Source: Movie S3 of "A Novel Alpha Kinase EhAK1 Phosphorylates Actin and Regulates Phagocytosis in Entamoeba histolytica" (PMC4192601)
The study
The authors study phagocytosis in the parasitic amoeba E. histolytica, using human red blood cells (RBCs) as the particle. They test what EhAK1, a protein with an alpha kinase domain and an SH3 domain, does in this process, by imaging, antisense knockdown and over-expression of normal or mutant protein.

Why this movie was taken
It shows living trophozoites over-expressing K85A-EhAK1, a mutant without kinase activity, mixed with labelled RBCs. A companion movie shows normal amoebae. Single panel, 158 frames: a grey transmitted-light image (apparently DIC) overlaid with green fluorescence. Green is the RBC label, CFSE according to the methods. The mutant construct is described as GFP-tagged, so some green could in principle come from the amoebae. No clock or scale bar is visible; the frame interval is not stated for this movie (another time-lapse in the paper used 3 s, at 37°C).

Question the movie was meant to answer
How do amoebae over-expressing kinase-dead EhAK1 behave towards RBCs, and does this differ from normal amoebae?

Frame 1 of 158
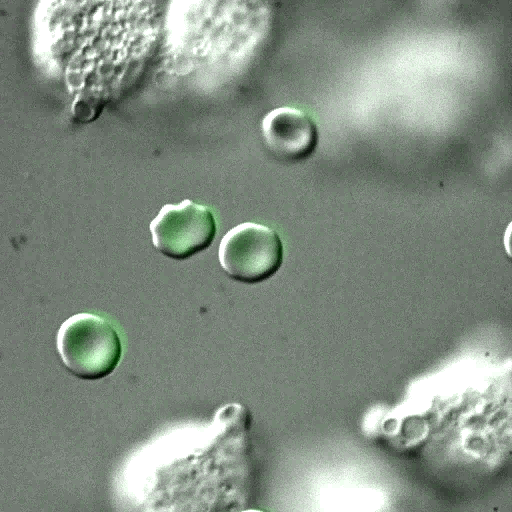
The hunters here are Entamoeba histolytica trophozoites, which crawl by actin-driven protrusion and eat human red blood cells. In normal amoebae, surface receptors, including the Gal/GalNAc lectin, bind the red cell, and calcium-linked signalling then builds an actin cup that surrounds the prey and pinches shut as a phagosome. EhAK1 is thought to act in this actin step, with its SH3 domain serving for protein contacts and its kinase domain for phosphorylation. K85A removes the kinase activity but leaves the rest of the protein, so an excess could compete with the native enzyme. The test is whether such amoebae still find, hold and engulf red cells.

At the start, most red cells are free: four lie in the open between the amoebae, mostly smooth and dimpled, one crenated, and their CFSE varies in strength. Another labelled cell is cut off beside the lower amoeba, so contact there cannot be judged. The amoebae are packed with granules and vacuoles, and three taper to narrow ends carrying small round vesicles or blebs, possibly uroids, though one frame cannot show direction of travel. None contains an obvious CFSE-bright red cell or shows clear GFP, and I see no definite cup. Uptake can therefore be followed from nearly the beginning.

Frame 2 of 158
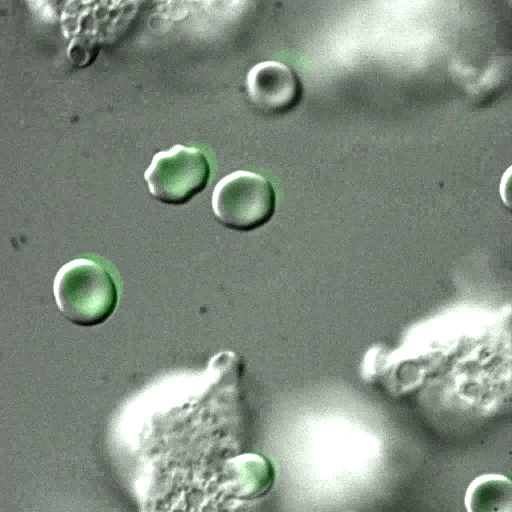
The lower amoeba is already in close contact with prey: the labelled red cell that was cut off before now lies against its flank. The whole field has shifted together, bringing this pair into view, so the amoeba has not just caught it. The red cell's outer side is smooth and round, while its inner side merges with the amoeba's granular body. That fits firm attachment or the start of a cup, but overlap in depth could look the same. If it is bound, loss of EhAK1 kinase activity has not prevented the first step, and the question becomes whether the amoeba can close around it.

The free red cells keep their shapes and are not being approached; the CFSE crescents beside them match the label lying offset from the transmitted-light image, not leakage. The right-hand amoeba is remodelling its narrow end: the terminal bleb has flattened and the small vesicle beside it is no longer visible, either absorbed or out of focus. Its cortex is therefore still active.

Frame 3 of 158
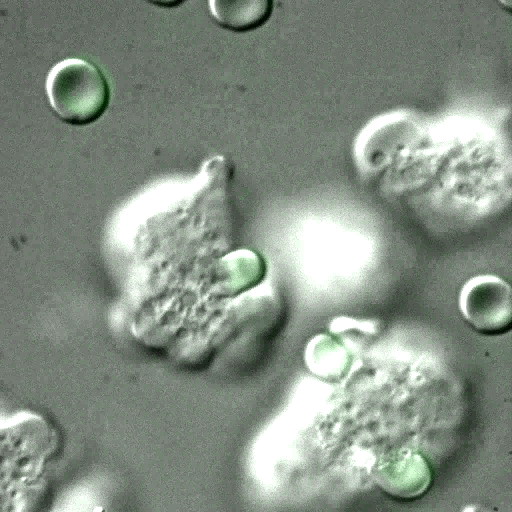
The kinase-dead amoebae can hold red cells: the centre amoeba keeps its prey at the same place on its flank after another shift of the field. The exposed part of this red cell is now finger-shaped, with a straight lower side and narrower than the free discs. It may be squeezed or drawn inward by the amoeba's cortex, though a disc seen edge-on could look similar. A smooth, granule-poor lobe lies just below it, probably an actin-rich or pressure-driven protrusion, but it was out of view before and no lip encloses the prey.

A second amoeba, newly in view, touches two labelled red cells. One sits outside its edge beside a small protrusion; the other is partly overlapped by granular cytoplasm. Neither is clearly internalised.

The right-hand amoeba has inflated its narrow end into a broad, clear lobe, so my suggestion of a uroid there now looks doubtful. Such rapid blebbing suggests that general cortical motility survives.

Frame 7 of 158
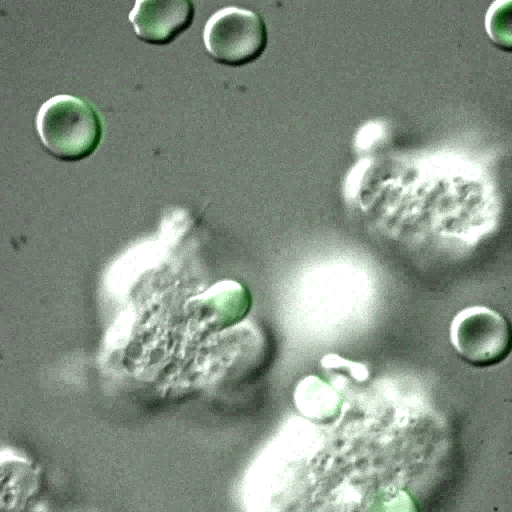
The centre amoeba is now pulling on its prey without closing around it. Over these frames the red cell changes steadily from a blunt finger to a teardrop, its inner end drawn into a narrow neck pointing into the granular cytoplasm while the labelled outer end stays round and exposed. A disc seen edge-on would not taper this way, so local traction or squeezing at a narrow mouth is the better reading, probably by actomyosin, although a small focus change may have exposed more of the neck. In other work, wild-type amoebae also stretch red cells during uptake, so deformation alone is not a mutant defect. Granules have moved into the clear lobe beneath, but it has not spread over the prey.

The right-hand amoeba abruptly extrudes a round bleb in the last step, as granules fill its clear lobe, consistent with pressure-driven protrusion. The lower amoeba keeps its outer red cell unengulfed; the dumbbell beside it may be an edge-on red cell rather than the protrusion I suggested.

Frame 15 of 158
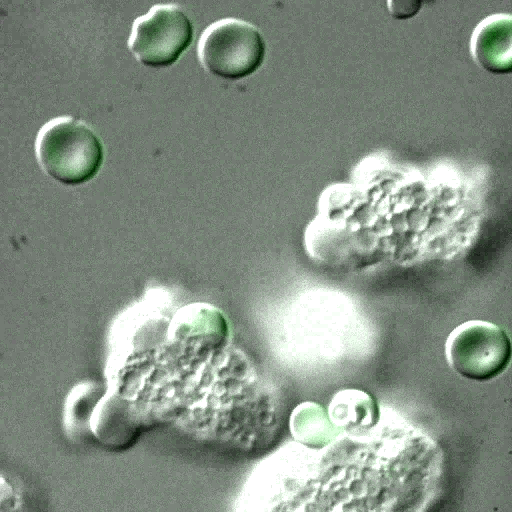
The centre amoeba has lost its squeeze on the prey but not its hold. The red cell's neck shortens and widens quickly at first, then the cell settles into a smooth dome on the granular cytoplasm, its labelled outer half still exposed. Probably local actomyosin tension eased and the elastic red cell membrane sprang back, although the amoeba was also turning and retracting its upper tip, so a changed viewing angle may contribute. The constriction I described was therefore transient and did not lead to closure. Granules meanwhile fill the clear lobe below, which advances past the prey rather than over it.

General motility looks intact: the right-hand amoeba puts out successive blebs along one edge, granules follow, and the body shifts that way.

The lower amoeba still holds its outer red cell, which now tapers inward. The neighbouring dumbbell has become a round, nearly unlabelled body with ring-like inclusions; it may be a turned, damaged red cell or an amoebic bleb. The second labelled cell left view with field drift, so its fate is unknown.

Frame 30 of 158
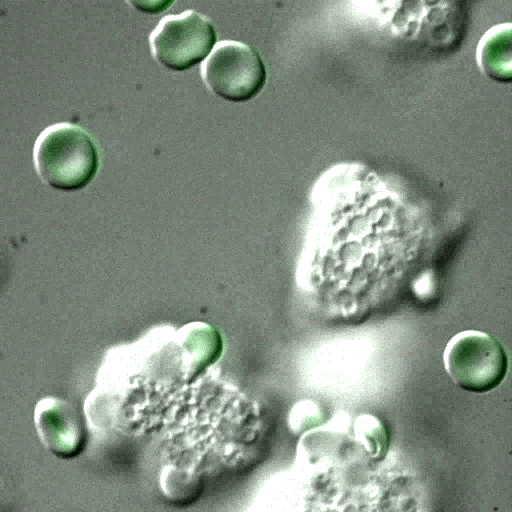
The centre amoeba still holds its prey but cannot be seen to complete uptake. The red cell stays a dome for most of this interval, then tapers inward again by the end, its labelled outer part still exposed. Renewed pulling, probably by actomyosin, would explain this, though the amoeba is also changing shape. Its clear lobes bulge beside the prey and a new bleb forms on the opposite side, so protrusion is active but does not produce a visible enclosing cup. The red cell next to its side lobe turns, shows its CFSE and separates, so that contact was not firm capture.

On the lower amoeba, the body with ring-like inclusions becomes a folded, labelled crescent, making a deformed red cell more likely than an amoebic bleb. Late on, a clear lobe rises between the two red cells. The folded one stays in place, but the rounder one loses the corner drawn toward its neighbour, moves away from it and starts to blur, so the lobe may be pushing this prey off rather than capturing it.

The right-hand amoeba replaces its many blebs with broader lobes and reorients. Its vacuoles, now in sharper focus, contain no obvious CFSE-labelled prey.

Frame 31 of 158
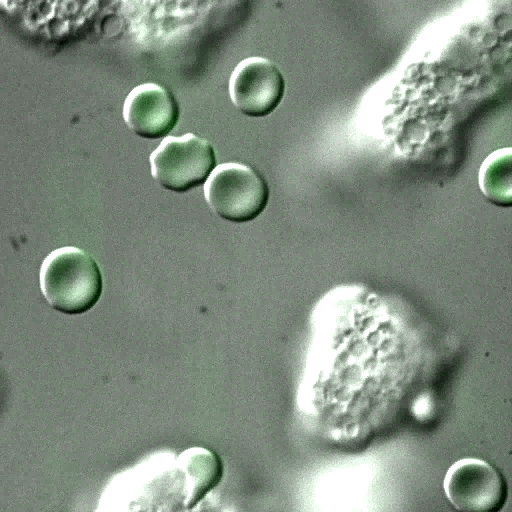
The centre amoeba keeps its grip and continues to draw on its prey without enclosing it. The red cell's inner end now forms a more distinct point directed into the granular cytoplasm, while its rounded, labelled end remains bare. This supports renewed traction, probably by actomyosin, although one step is little evidence. A jump of the field hides most of this amoeba and all of the lower one, so their other contacts cannot be followed here.

The right-hand amoeba's rounded bleb flattens into a broad clear margin, a small sign of continuing cortical remodelling.

The jump reveals more of the upper amoeba, an elongated cell with granule-poor cytoplasm along one side, and parts of others at the top. Several red cells lie nearby without clear attachment, and no CFSE-bright prey is evident inside these amoebae. The faint haze trailing the red cells is probably motion smear during the jump, not CFSE leakage or amoebic GFP.

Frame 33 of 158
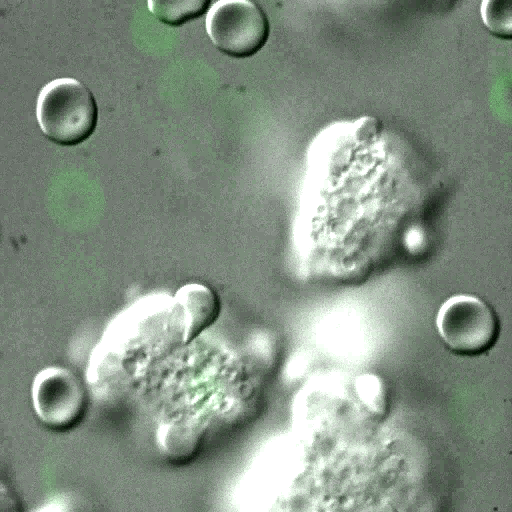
The centre amoeba holds its red cell in a stretched, half-captured state. The prey stays a teardrop, its fine point reaching the granular cytoplasm and its rounded end bare, while a clear lobe flanks one side without closing over it. The persistence of the taper through the field shift supports sustained traction at a narrow attachment, but there is no clear inward progress. Signal over the amoeba's granules could be mistaken for swallowed prey; it is probably the held red cell's CFSE image, displaced by about as much as the labels of the free red cells, so it shows neither uptake nor GFP.

With most of this amoeba back in view, blebs project from several sides, and the red cell beside its side lobe remains outside. The right-hand amoeba pushes out a small rounded bleb at its upper tip, so protrusive activity continues away from prey.

The lower amoeba returns with its folded red cell still at the edge as a bright teardrop, in the same place as before the jump. Its rounder prey is now a blurred oval standing off the clear lobe that rose beneath it, so this amoeba has probably pushed it away or lifted it out of focus rather than drawn it in.

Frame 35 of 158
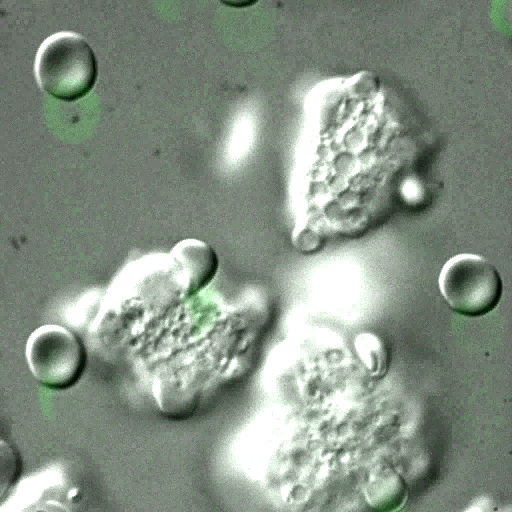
The centre amoeba still holds its red cell without swallowing it. When the CFSE image briefly falls back into register, the label fills the exposed teardrop and the granular cytoplasm beneath is clear, confirming that the signal over the granules was this red cell's displaced label. The offset returns with the next field shift. The prey's fine point then looks broader and blunter, perhaps because traction has eased as it did before, but focus changed in the same step, so I would not call it a release. No lip has advanced over the bare end.

The lower amoeba loses its rounder prey in these frames: the blurred oval fades and a broad clear lobe fills its place. No labelled body of red-cell size appears in the lobe, so release is likelier than uptake, though the lobe is partly overexposed and the cell may simply lie above the focal plane. The folded red cell stays at the edge, its slit sharper. Farther back, a round, apparently labelled red cell overlaps granular cytoplasm; it may be the one that left view earlier, but whether it is inside or merely against the surface is unclear.

The right-hand amoeba's vacuoles sharpen and show no CFSE-bright prey, while a small vesicle or bleb appears at its lower tip.

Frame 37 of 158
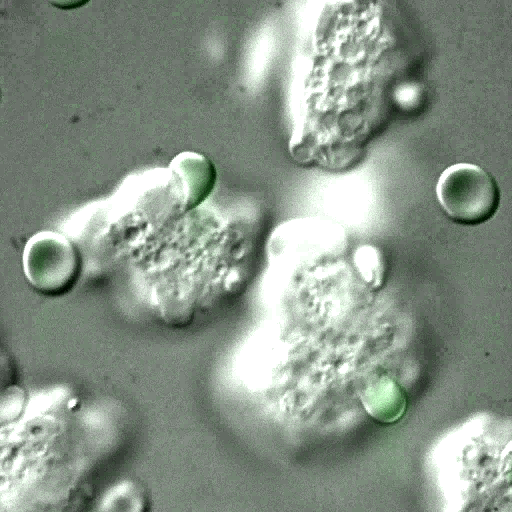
The kinase-dead amoebae keep hold of some red cells while their cortex stays busy elsewhere. With label and transmitted-light image largely back in register, CFSE fills the centre amoeba's bare teardrop; the faint signal remaining over the granules is a leftover displaced image. The prey's inner end remains pointed beside the clear lobe, making a sustained easing of traction unlikely, and no lip has closed over it.

The lower amoeba, now wholly in view, holds a labelled red cell at the body margin. Its rounded outer end reaches the edge while its inner end overlaps granular cytoplasm, which fits firm attachment or partial uptake better than a deep phagosome. The folded red cell at the other end shows CFSE along its shaded rim when in register; the rest is overexposed, so its weak label does not mean that it has leaked. The rounder prey that lay beside it has not returned, leaving two held cells.

Blebbing continues: the lower amoeba rounds up a clear lobe where that prey had been, and the right-hand amoeba rapidly adds a broad bleb beside its small vesicle. Protrusive force thus appears available, but is not visibly organised around prey.

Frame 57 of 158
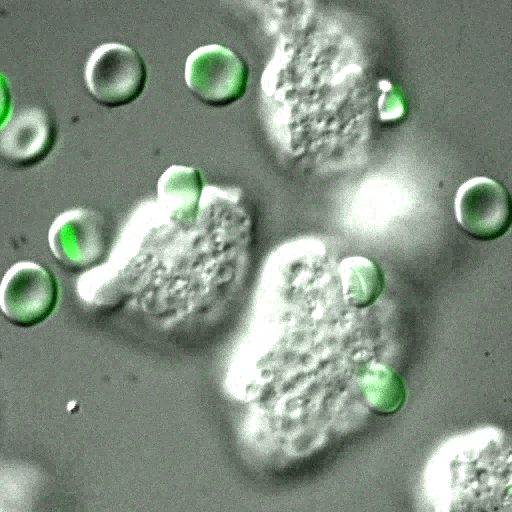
The centre amoeba may be making its first real inward progress. Its red cell broadens into a dome, then becomes waisted, and by the end a pale labelled wedge lies within the cell margin below the exposed outer part. The free red cells' label is now nearly in register, so the wedge is probably prey drawn in through a tight neck rather than a displaced image. Clear protrusions flank it without covering the outer end, so this is partial uptake at most, and slow.

The lower amoeba's folded red cell opens into a rounded, creased cell with clear CFSE, so it has been held and deformed without losing its contents. Both remaining prey stay exposed while the amoeba reshapes and blebs on the opposite flank.

Beside the right-hand amoeba, a bright body resolves into a small labelled red cell or fragment that then crumples, perhaps pulled through an out-of-focus attachment. The amoeba's blebbed tip flattens broadly. Other red cells settle nearby, uncaptured.

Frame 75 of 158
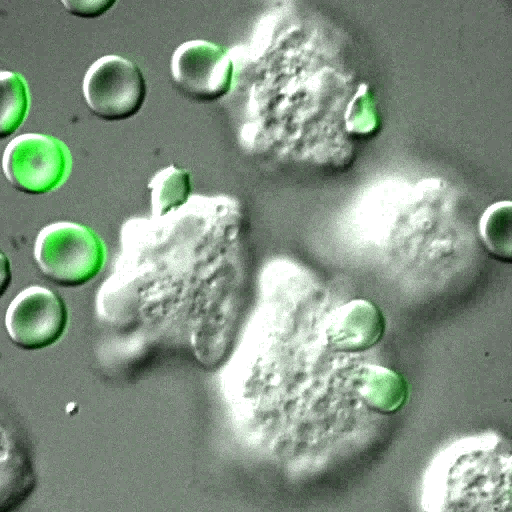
The centre amoeba loses the partial uptake I suggested. Its prey's labelled wedge stays within the cell margin at first, then disappears abruptly, leaving a smaller, angular red cell standing out from the edge on a narrow base. The wedge may have slipped back when traction failed. A severed piece could explain the smaller remnant, but no CFSE-bright fragment is visible inside, and the red cell may simply have turned edge-on. Either way, I see no completed engulfment of the whole cell.

The lower amoeba bends its upper prey into a curved, stretched form, which then rounds up with creases converging on its inner end. This is strong but reversible pulling, probably by actomyosin; the other prey stays tapered and exposed.

The right-hand amoeba advances onto a free red cell, whose touching side becomes creased, suggesting new adhesion, and it keeps the small folded one at its opposite edge. The centre amoeba meanwhile retracts its side lobe and forms new blebs, so motility and contact persist while closure fails to appear.

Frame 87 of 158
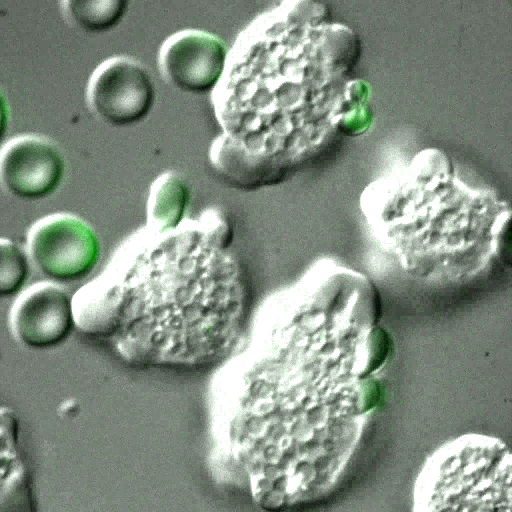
The amoebae keep working at the same prey, still without a visible closure. On the lower amoeba, the lower red cell is drawn to an inward point with a squared outer end, while the upper one bends along the flank; late on, both project less. This could be partial uptake, but the focal plane shifts in the same steps and the cells may have turned edge-on. The centre amoeba's prey stays angular, then smooths into an oval on its narrow base, probably elastic recovery as traction eases, which favours a turned or strained whole cell over the severed remnant I considered.

The right-hand amoeba's free red cell loses its crease quickly but keeps a flattened side against the amoeba for several frames, then rounds up at the edge. The amoeba thus presses on it or adheres weakly, without drawing it in. Its small folded prey is pinched into lobes.

Many round vacuoles come into focus without an obvious CFSE-filled red cell. A tiny speck in the centre amoeba could be a bitten fragment or noise. Blebs and a renewed side lobe, which reaches a free red cell, show that protrusion continues.

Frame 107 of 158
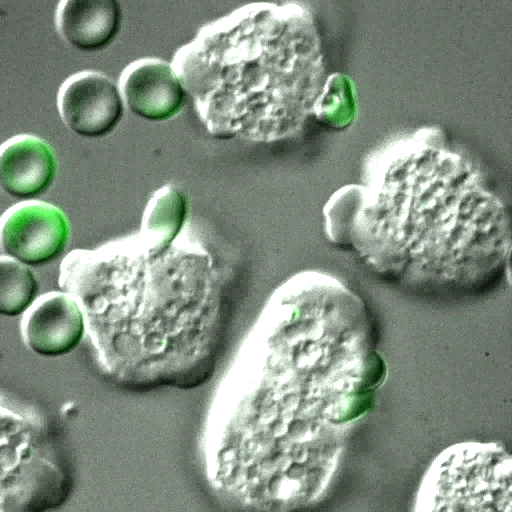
The amoebae are still pulling on held red cells without enclosing them. The centre amoeba's prey changes from an oval into a leaf shape, and from about a third of the way through its inner end is a curved tail running into the cell margin. The tail then persists, so traction, probably by actomyosin, has resumed and is sustained, yet the labelled body stays bare. The lower amoeba draws its lower prey into a ragged inward point while the upper one remains a dome.

Blebbing does not become capture: the centre amoeba's side lobe presses on a free red cell, dents it, then withdraws, leaving it round. The folded prey of the upper amoeba (my "right-hand" one) compacts, then stands out again.

The centre amoeba's CFSE-range speck persists, now at a small vacuole, so noise is less likely; another appears late in the lower amoeba. These may be bitten red-cell fragments, though I see no bite, and autofluorescence or GFP aggregates remain possible. Any such uptake is far smaller than a whole cell.

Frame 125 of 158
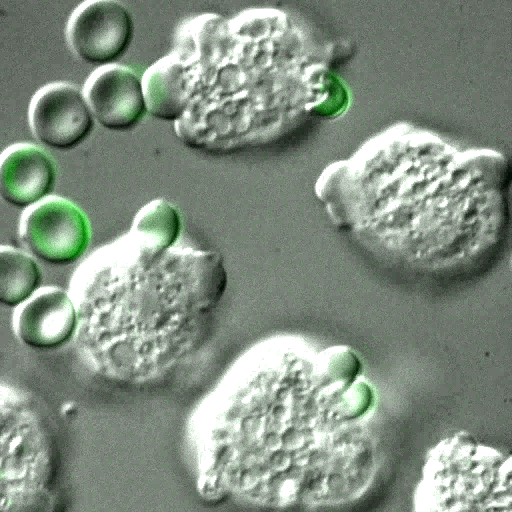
The amoebae let their prey spring back while still holding it. The centre amoeba's red cell loses its curved tail early on, then shortens and widens into a rounded dome, its labelled end bare. Traction, probably actomyosin-based, has therefore eased again. The lower amoeba sends granules into a broad lobe below its prey and gradually withdraws its long upper end; late on, both red cells round up and stand out clearly. That weakens the partial uptake I considered for them, though the turning body also changes the view.

The upper amoeba puts out successive blebs, and the last one pushes a free red cell and its neighbour away instead of catching them. The CFSE patch on that bleb is probably the displaced cell's lagging label. Its folded prey now has a smooth outer cap and a crumpled inner end.

The lower amoeba's speck travels with the granules before fading, supporting a small internal body. No whole red cell is enclosed.

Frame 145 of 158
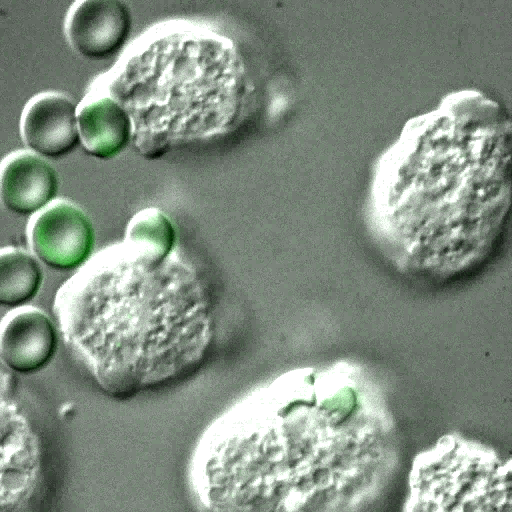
The lower amoeba gives a possible, but not secure, sign of uptake. From about a third of the way through this interval, less and less of its upper prey's dome can be made out. By the end only a small labelled knob, a thin strand and a curved band at the granule border are distinct. The amoeba could be drawing it through a narrow opening by actomyosin. However, the clear cytoplasm beside it becomes overexposed as the dome fades, so the label could be hidden there and the knob and band may be only the shaded rim of an intact red cell. Clear cytoplasm also spreads beyond the other prey, which now lies inside the amoeba's outline. The amoeba has flattened and turned with a change of focus, so it may overlap its prey rather than enclose it. Slow, impaired uptake remains possible, but this view cannot show it.

The centre amoeba still holds its prey as an exposed dome. The upper amoeba's folded prey stretches, then blurs and loses visible CFSE, through defocus or damage. On the opposite side, a free red cell folds beside a bleb, then rounds up against the amoeba without being enclosed.

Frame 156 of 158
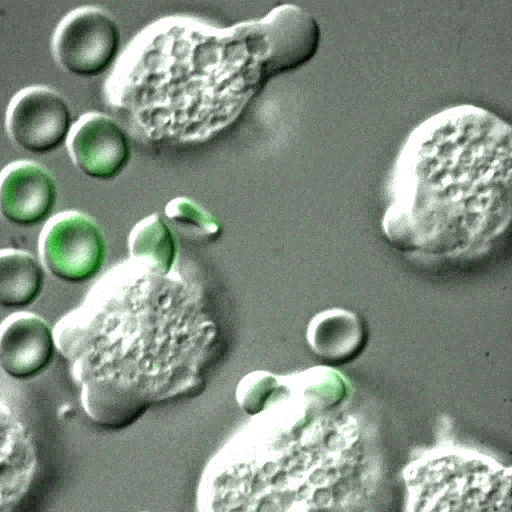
The lower amoeba has not swallowed its upper prey: by mid-interval CFSE again fills a rounded red cell in the smooth bump where only a rim could be seen before, and its inner end is still crumpled. The other prey again bulges from the edge. Either traction failed and the red cells sprang back, or the amoeba merely overlapped them while overexposure hid the label; the bump's unchanged place favours the second. My case for slow uptake therefore weakens. A faint CFSE patch inside the margin could be a drawn-in part or displaced label.

The centre amoeba's prey sharpens from a dome into a creased leaf, still bare. A small, folded, labelled body comes into focus at its tip, probably another red cell stuck to it or a fragment.

The upper amoeba abruptly inflates a large, granule-free bleb away from prey, while the red cell that had folded against it becomes a smooth disc. Its sharply focused vacuoles show no CFSE-bright cell.

These kinase-dead amoebae thus bind, pull and bleb, but I see no completed whole-cell engulfment. Attributing that to lost kinase activity requires the companion movie.

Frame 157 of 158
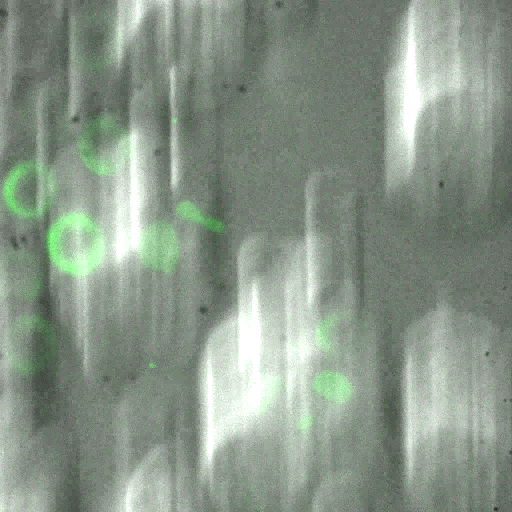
The amoebae have no visible new uptake in this step: their bodies are smeared by field movement, so blebbing and cup formation cannot be judged, but the sharp CFSE signal still shows where the prey is. The free red cells' labels match their previous positions, so this signal can be read against the last clear view. The centre amoeba's prey is a filled, rounded label with no tail into the cell, so little of it seems to have been drawn in. The small body at its tip is a continuous, waisted club, fitting a stretched red cell or a large fragment.

The lower amoeba has a compact labelled spot just inside its former margin, separate from its oval prey. Displaced label, which I considered, now looks unlikely; a drawn-in or bitten piece is more plausible. The centre amoeba's speck also persists, and another lies over the upper amoeba. No amoeba-wide GFP or new internal signal as large as a red cell appears, though weakly labelled prey could be missed.

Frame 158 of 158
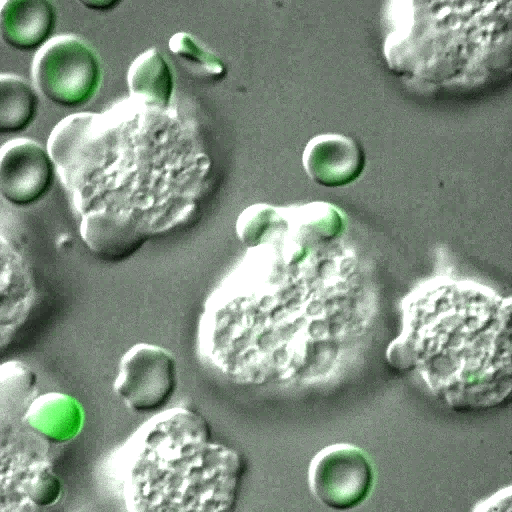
The kinase-dead amoebae end the movie still gripping red cells, with no whole-cell uptake established. With the field steady again, the centre amoeba's prey is a creased, CFSE-filled leaf standing on its edge, while smooth blebs bulge from other sides. The club near its tip lies in the medium, apparently unattached. It is about as long as a free red cell is wide, so it is probably a biconcave cell seen edge-on, not the stretched cell or fragment I proposed.

The lower amoeba keeps both prey as exposed domes. Its compact CFSE spot has moved with it and overlaps granular cytoplasm, which supports a drawn-in or bitten piece; its labelled area is well under a third of a free red cell's.

A newly visible amoeba holds a bright, tapered red cell at its edge. A second, smaller and weaker labelled body sits half sunk in its granular margin with its outer rim exposed. This could be a partly engulfed red cell, but one frame cannot show its history. Another amoeba contains only small bright specks.

Adhesion, traction and blebbing thus persist, while cup extension or closure appears deficient. That fits a requirement for EhAK1 kinase activity in organising actin, but actin is not labelled here and normal amoebae are needed for comparison.

